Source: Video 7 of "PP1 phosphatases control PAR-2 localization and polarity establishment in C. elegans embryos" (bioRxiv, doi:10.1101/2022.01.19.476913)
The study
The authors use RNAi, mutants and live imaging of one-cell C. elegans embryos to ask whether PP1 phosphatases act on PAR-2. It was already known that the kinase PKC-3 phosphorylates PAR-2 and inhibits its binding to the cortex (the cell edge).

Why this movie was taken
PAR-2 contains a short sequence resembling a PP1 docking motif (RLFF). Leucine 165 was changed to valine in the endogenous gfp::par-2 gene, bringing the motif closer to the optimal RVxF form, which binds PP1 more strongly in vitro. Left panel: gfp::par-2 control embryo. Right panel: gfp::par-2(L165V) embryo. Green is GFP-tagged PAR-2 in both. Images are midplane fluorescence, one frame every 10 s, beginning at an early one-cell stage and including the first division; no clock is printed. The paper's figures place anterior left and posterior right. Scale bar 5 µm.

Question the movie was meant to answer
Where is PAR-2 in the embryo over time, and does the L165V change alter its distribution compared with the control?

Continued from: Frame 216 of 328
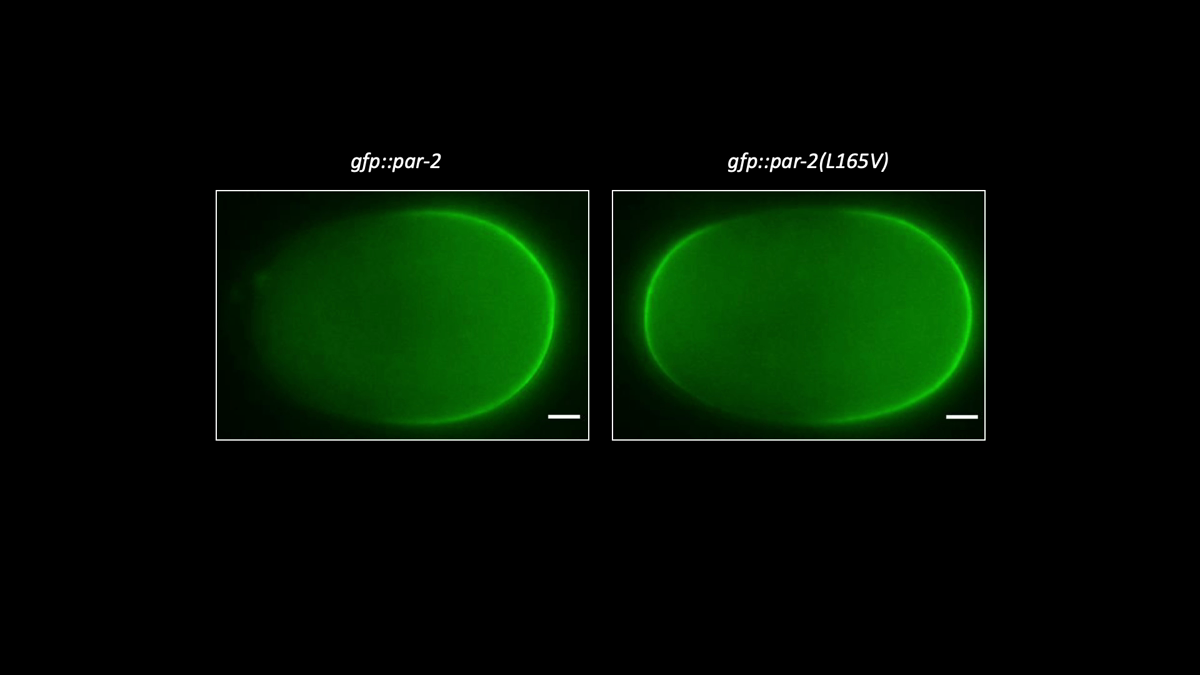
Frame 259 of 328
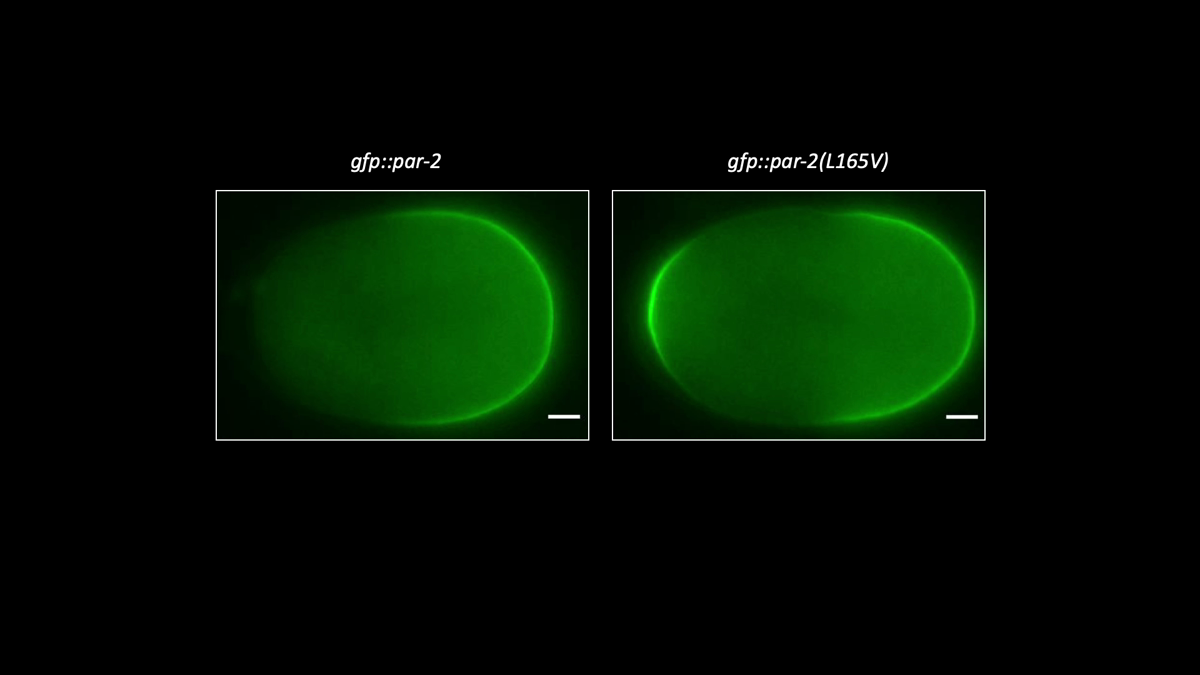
The L165V zygote is renewing cortical contraction at its anterior, and this now compacts the extra PAR-2 domain instead of erasing it. The cap stays smooth for the first half of the interval, then flattens into facets, draws back slightly at the pole and rounds up as a brighter crescent, shortening from about 29 to 23 µm of midplane cortex. Its excess over the cytoplasm nearly doubles, close to what a fixed amount of PAR-2 packed into a smaller cap would give. This favours actomyosin flow carrying bound PAR-2 toward the pole, although membrane bunching or fresh binding could add brightness. The faint PAR-2-poor band that probably marks the spindle now reaches toward the posterior pole, and its posterior end appears to rock from side to side, so anaphase has probably begun. From other work, cortical ECT-2, which activates contractility, becomes more strongly anterior at anaphase (PMC9799973). The anterior domain is thus mechanically mobile, while PP1 probably still keeps its PAR-2 able to bind.

The posterior domain persists, with a slight step at its front edge on one flank, but no cleavage furrow is visible yet. The control keeps its single domain ending near mid-embryo and its nearly bare anterior. Its posterior rim dims by about 15%, twice as much as the nearby cytoplasm, and the mutant's posterior rim dims similarly, so a little PAR-2 may be leaving, though focus could contribute.

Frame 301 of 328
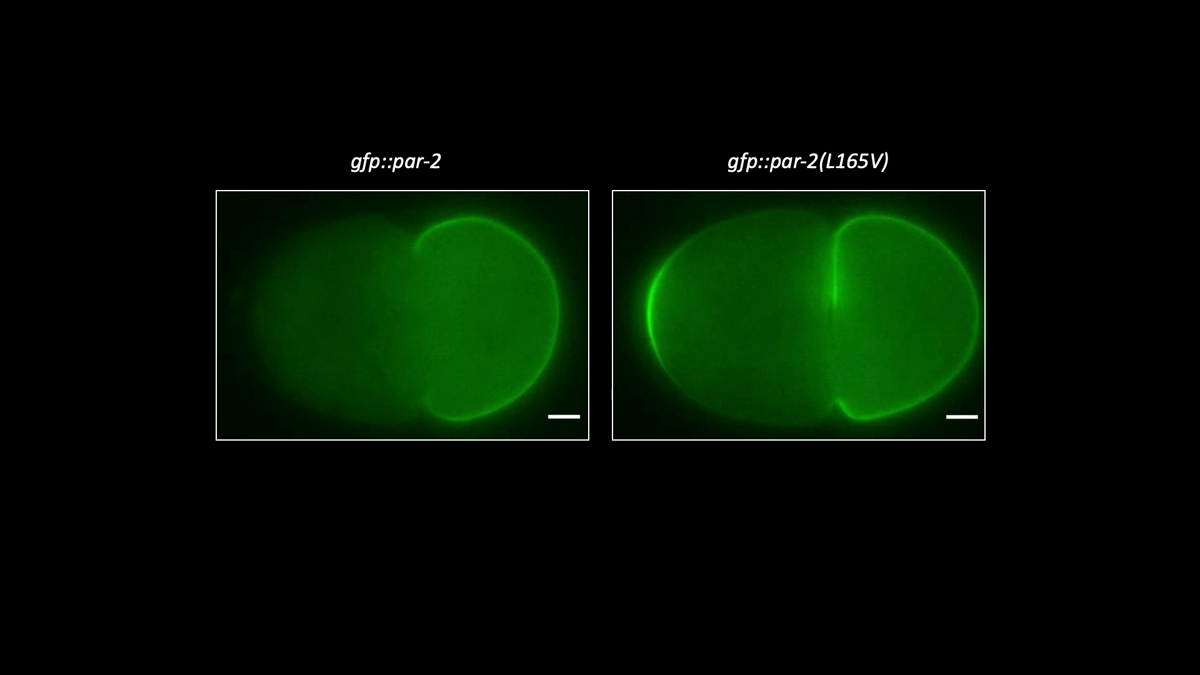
Both zygotes are now in cytokinesis, and each furrow forms where its posterior PAR-2 domain ends. The L165V zygote furrows about a minute earlier, notching on both flanks, but then only one side drives deep, past a third of the way across. Such one-sided ingression is normal in this zygote (PMC12013513). PAR-2 follows the membrane inward; the bright furrow line probably includes apposed membranes, so its brightness need not mean extra loading. The control furrows stay shallower, with PAR-2 ending at their tips. Before furrowing, the control's faint PAR-2-poor spindle region rocks at its posterior end and separates into two lobes, as in anaphase.

PAR-2 meanwhile thins over the outer posterior cortex of both embryos. At the pole it falls from about 1.7 times the cytoplasm to 1.2 in the control and to level with it in L165V, while the posterior cytoplasm barely fades. Release into the cytoplasm, flow into the furrow and stretching could all contribute. The mutant's anterior cap behaves differently: it narrows further, to about 19 to 20 µm, and its rim stays strong. Narrowing without brightening suggests some loss there too, but the future anterior cell still looks set to inherit cortical PAR-2.

In both, the future posterior cell is the smaller one. L165V thus keeps a size asymmetry despite PAR-2 at both poles, probably because its spindle was still displaced posteriorly.

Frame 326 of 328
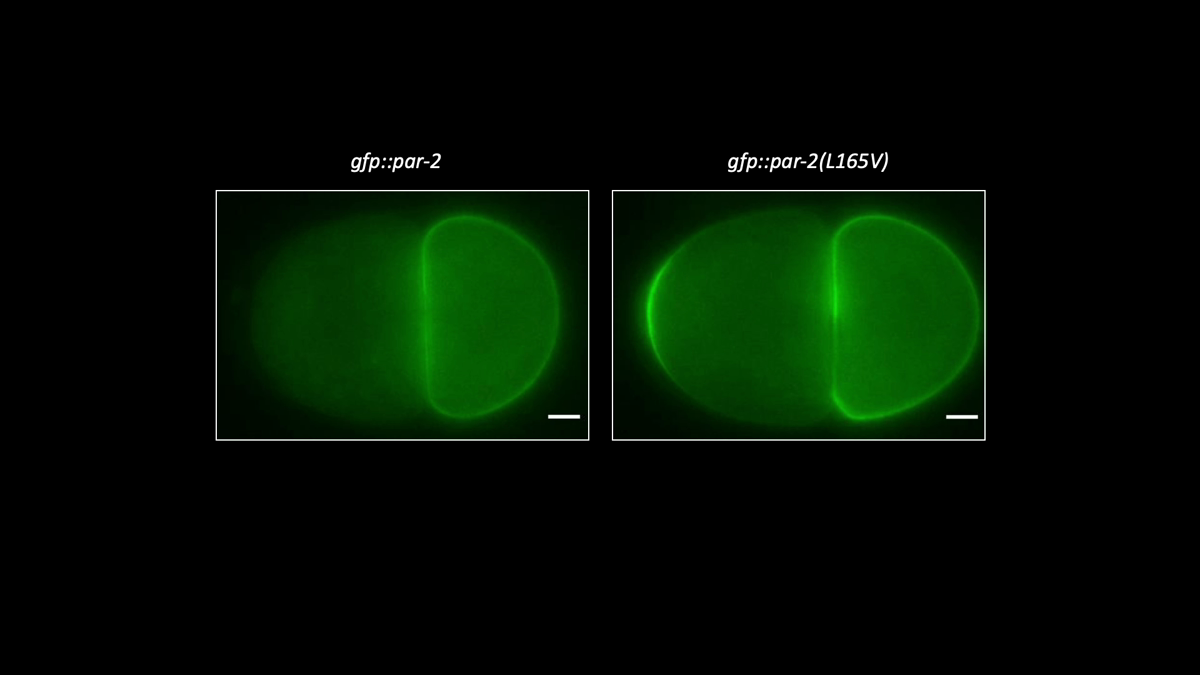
Both zygotes now partition into two cells, and PAR-2 inheritance differs as expected. The L165V embryo finishes first: within about 20 s its shallow flank catches up and a PAR-2 line spans the cell, brightest near where the leading furrow had reached. That spot probably combines converging membrane with signal from the ring closing above and below the midplane. The L165V recording stops there and is held as a still while the control runs on for another minute, so its later steadiness is not evidence. The control then draws in from both flanks; its blurred, slightly bowed partition sharpens into one straight line, as expected when ring closure brings the two daughter membranes together. Final abscission cannot be judged here.

The control's PAR-2 lines the smaller posterior cell and the new contact, while its outer posterior rim keeps fading and the anterior cell's outer cortex stays nearly bare. In L165V, the larger anterior cell still has its bright polar cap when the recording ends. Stronger PP1 docking thus probably lets PAR-2 resist PKC-3 up to division, so both daughters begin with cortical PAR-2 despite unequal sizes; whether the anterior cell later clears it is not shown. Which daughter's membrane carries PAR-2 at the contact cannot be resolved.

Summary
PAR-2 marks the posterior cortex of the one-cell embryo, while PKC-3 phosphorylates it and excludes it from the anterior. Each recorded image is shown about three times, so at 10 s per image the control spans about 17 min and L165V about 16 min, its last image being held from frame 307. At the start, control PAR-2 was mostly cytoplasmic, whereas L165V lined nearly the whole cortex. By about 2 min (frame 53), both zygotes had a posterior domain, probably built by the centrosome cue and anterior-directed actomyosin flow. By about 4 min (frame 89), the control had one domain ending at a pseudocleavage furrow, while L165V had cleared only mid-embryo and was bipolar. Pronuclei met at about 7 min in L165V and slightly later in the control, and posterior PAR-2 kept loading as the furrows relaxed. The patterns held into probable mitosis (about 11 min, frame 216). The L165V anterior cap compacted from about 12 min, near probable anaphase. Furrows appeared at about 14 min (L165V) and 15 min (control), posterior cortical PAR-2 thinned in both, and both zygotes divided unequally.

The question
Yes: L165V alters PAR-2 distribution in this embryo. Control PAR-2 goes from cytoplasm (frame 1) to one posterior domain (53, 89, 216), then lines the smaller posterior cell and the new contact (326). L165V is on the anterior cortex from the first frame, has not cleared it by its last image (307), and gives the larger anterior cell a bright cap. Early stage mismatch cannot explain a difference that lasts to division, but later clearing is not excluded. The movie answers the localization question clearly for this pair, but one embryo each cannot show how often it happens; the authors' legend says most L165V embryos lose the anterior PAR-2 during the first division, so this one may be a strong or slow case. It supports the mechanism only partly: PP1, PKC-3 and PAR-2 phosphorylation are not seen.

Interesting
First, L165V PAR-2 leaves mid-embryo cortex but stays at both poles, and the anterior cap is smooth, bulging and bounded by a fold (frame 89). PKC-3 and contractile actomyosin may be pushed into a central band by converging flows; in embryos made bipolar by losing Aurora A, PKC-3 is indeed restricted to the middle (PMC6417861). The pattern is clear; the cause is moderately likely. Imaging tagged PKC-3 and myosin (NMY-2) with flow tracking would test it.

Second, the anterior cap shortens from about 29 to 23 µm while its PAR-2 excess nearly doubles (frames 216 to 259), then narrows to about 19 to 20 µm without brightening (to 301). Cortical flow probably packs bound PAR-2 poleward first, with some loss during cytokinesis; membrane bunching and the single midplane limit this. I am moderately sure of the transport. Single-particle tracking of PAR-2, or fast inactivation of temperature-sensitive myosin at mitosis, would test it.

Third, L165V still divides unequally: the posterior cell takes about 42% of the embryo's length, against 45% in the control, despite PAR-2 at both poles. Perhaps enough PAR asymmetry remains to pull the spindle posteriorly; I am less sure of this. Spindle tracking, cortical GPR-1/2 imaging, and following daughter fates and cell-cycle timing in many embryos would test it.

